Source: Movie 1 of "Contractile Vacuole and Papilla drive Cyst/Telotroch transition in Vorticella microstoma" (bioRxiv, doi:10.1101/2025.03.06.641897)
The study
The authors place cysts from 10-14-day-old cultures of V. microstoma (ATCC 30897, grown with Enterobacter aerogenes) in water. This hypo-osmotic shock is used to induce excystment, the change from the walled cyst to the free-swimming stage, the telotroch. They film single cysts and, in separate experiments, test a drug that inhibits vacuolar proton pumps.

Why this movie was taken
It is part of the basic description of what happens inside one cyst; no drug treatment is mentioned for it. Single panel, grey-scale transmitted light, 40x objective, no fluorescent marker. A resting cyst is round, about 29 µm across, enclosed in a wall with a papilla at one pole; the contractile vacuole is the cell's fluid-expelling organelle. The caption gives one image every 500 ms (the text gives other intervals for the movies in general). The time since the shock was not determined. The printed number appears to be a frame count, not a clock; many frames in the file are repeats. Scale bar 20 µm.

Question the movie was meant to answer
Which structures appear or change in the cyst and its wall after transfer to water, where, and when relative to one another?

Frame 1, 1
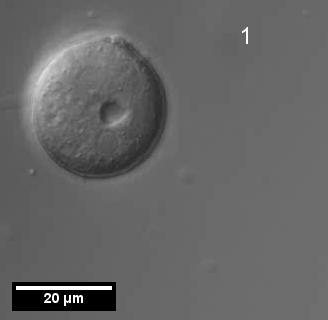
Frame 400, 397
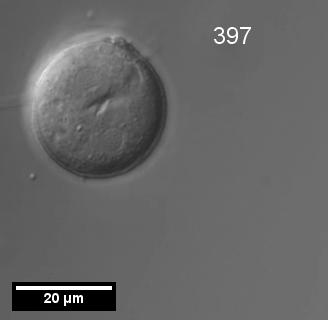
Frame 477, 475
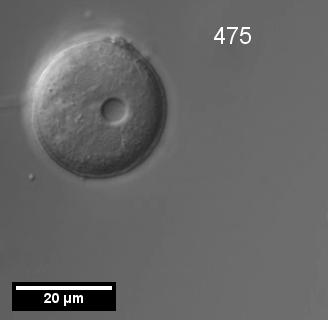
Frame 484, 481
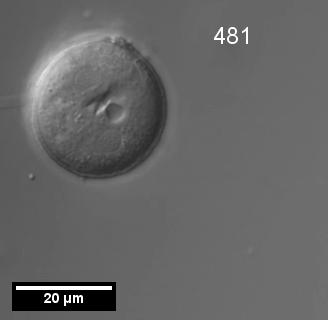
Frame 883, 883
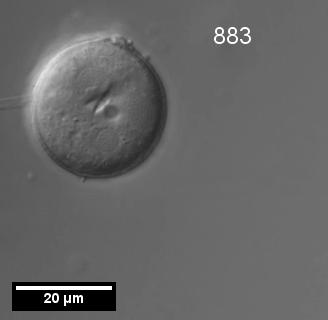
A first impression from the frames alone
The volume at which the vacuole discharges rises as confinement is lost, and discharge ceases once the cell is outside. Seen: the full vacuole is about 5-5.5 µm in the closed cyst and about 6.5 µm in the unusually long filling that spans the first wall movement (about 1657-1760). It then fills to 6-6.5 µm while the lobe creeps out, reaches about 6 by 8 µm during exit, and 12.5 µm without visible emptying outside. The last emptying is at about 2395, before the surge. Inference: pressure of cytoplasm held by the wall may help trigger or drive systole, so a loosening wall would raise the filling threshold and freedom would stall discharge. This would link vacuole rhythm, wall yielding and post-exit enlargement through one mechanical variable. A developmental change in the pore, or a dying cell, would give a similar sequence.

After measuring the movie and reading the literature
Vacuole fills further as one cyst opens
In one cyst the water-expelling vacuole emptied at a steady size while the wall was closed, at larger and larger sizes as the wall bulged, and not at all after escape, but of two other filmed cysts one appeared to empty its vacuole after escape and the other filled just as far while still closed, so loss of wall pressure is not shown to be the cause.

What is untested comes first. No movie manipulates or measures pressure, so the proposed cause, loss of wall confinement, cannot be tested directly, and the comparisons available are mixed or against it.

What is seen, in one cell. In Movie 1 the contractile vacuole discharges 29 times at 5.22 ± 0.19 µm while the wall is closed. One long cycle follows, with no visible vacuole for about 40 counts and then filling to 6.9 µm, during which the wall starts to move. Size drops to 5.6 µm, then rises over nine discharges to 6.7 µm as the lobe advances. After 2389-2395 no discharge is seen in sampled frames, through exit and outside, where the vacuole reaches 12.9 µm. Interval and volume rise together, so filling stays near 1.4-1.75 µm³ per count while yielding and 1.2-1.4 outside. Entry changes little; the time of discharge changes.

Other movies. In favour: Movie 3 intervals lengthen as its wall yields (42, 60, 78, 108 frames), and no emptying is seen for about 70 s spanning exit. Against: Movie 3 fills as far with no lobe as with one, and its size is not flat while closed; focus steps limit finer comparison. In Movie 2 the vacuole appears to empty and refill once outside. So absence of discharge around exit holds in 2 of 3 movies, and freedom does not always stop it. In Movie 1 itself the drop after 1741 and the silent squeeze through the hole also speak against pressure as the trigger.

The freed cell of Movie 1 rounds up and loses visible oral structure from about 2935, so its last swelling may be failure. This starts long after the last discharge, and Movie 3 pauses without it, so failure is not the whole story.

The paper holds the core: vacuole diameter rises from first beat to last beat to released cell in 14 cells, and final beats slow. Fig. 5C appears to plot the late cycles of this cell; Fig. 2 shows its stills. The published version says the same. In Colpoda the vacuole stops pulsing before rupture and resumes on release, the reverse order.

My reading: a staged late change in discharge set-point, about 45%, cause unknown; confinement about 15%. What remains new is a pulse-by-pulse record from one cell. The deciding test is to follow several freed, swimming cells for minutes and measure the size at each discharge.

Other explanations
1. Loss of confinement raises the threshold (first reader), about 15%. For: size follows the lobe in 9 discharges of Movie 1; intervals lengthen with yielding in Movie 3; no discharge after exit in 2 of 3 movies. Against: size falls from 6.9 to 5.6 µm as the lobe grows; the squeeze through the hole deforms the vacuole without discharge, though pressure may already have been lost; Movie 3 fills as far with no lobe; Movie 2 appears to empty when free.
2. Cell failure explains the end of Movie 1, about 15%. For: rounding and loss of visible oral structure. Against: these start some 550 counts after the last discharge; internal motion persists; Movie 3 also does not discharge and keeps its shape; large vacuoles are usual in released cells.
3. Outflow path (cytopharynx, closed oral cavity) remodelled or kinked at exit, about 15%. For: fluid goes there. Against: a larger cavity should ease outflow; no pore seen.
4. Programmed non-pulsating vacuole as in Colpoda, about 5%. Against: there it grows before rupture and pulsing resumes on release.
5. Measurement artefact in Movie 1, about 5%. Against: sharp rims, smooth trend, doubled intervals.

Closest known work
Nearest: PMC13731103 (opened by keyword), the published version: same first/last/released diameters, turgor or actin proposed for the wall break. What is left as new is only the pulse-by-pulse record from one cell.
PMC4070682 (opened), Colpoda cucullus. Same: a pulsating vacuole gives way to a growing non-pulsating one around excystment; azide-treated vegetative cells stop pulsing, swell and burst. Differs: growth occurs inside the closed wall and pulsing resumes on release, the reverse of Movie 1.
PMC7262877 (abstract only), Dictyostelium without copine A: oversized vacuoles that take longer to expel; no wall involved.
PMC8891572 (title and opening only): review of ciliate cysts.
Searches for pressure-driven discharge and for wall confinement found no direct test. I recall work on cytoplasmic pressure emptying amoeba vacuoles but could not find it here, so novelty of the mechanism is not claimed.

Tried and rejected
Gradient-ring fit for Movie 3 misplaced in many frames, replaced by blob size, which is relative only. My first reading that Movie 3 fillings are smaller at first yielding (3.3 µm at 2767) is withdrawn: allowing the frame before gives 4.15, against 4.06 at 2689, and focus steps near 2700 and 2800 blur this. The small 2803 value is probably a focus step, not a discharge. My first entry that arrest was untestable in Movie 3 was wrong: the sampled frames cover about 70 s with no emptying. Movie 2 diameters not measurable. Motion as a viability test is inconclusive. Outside cell area includes halo, so swelling is not quantified.

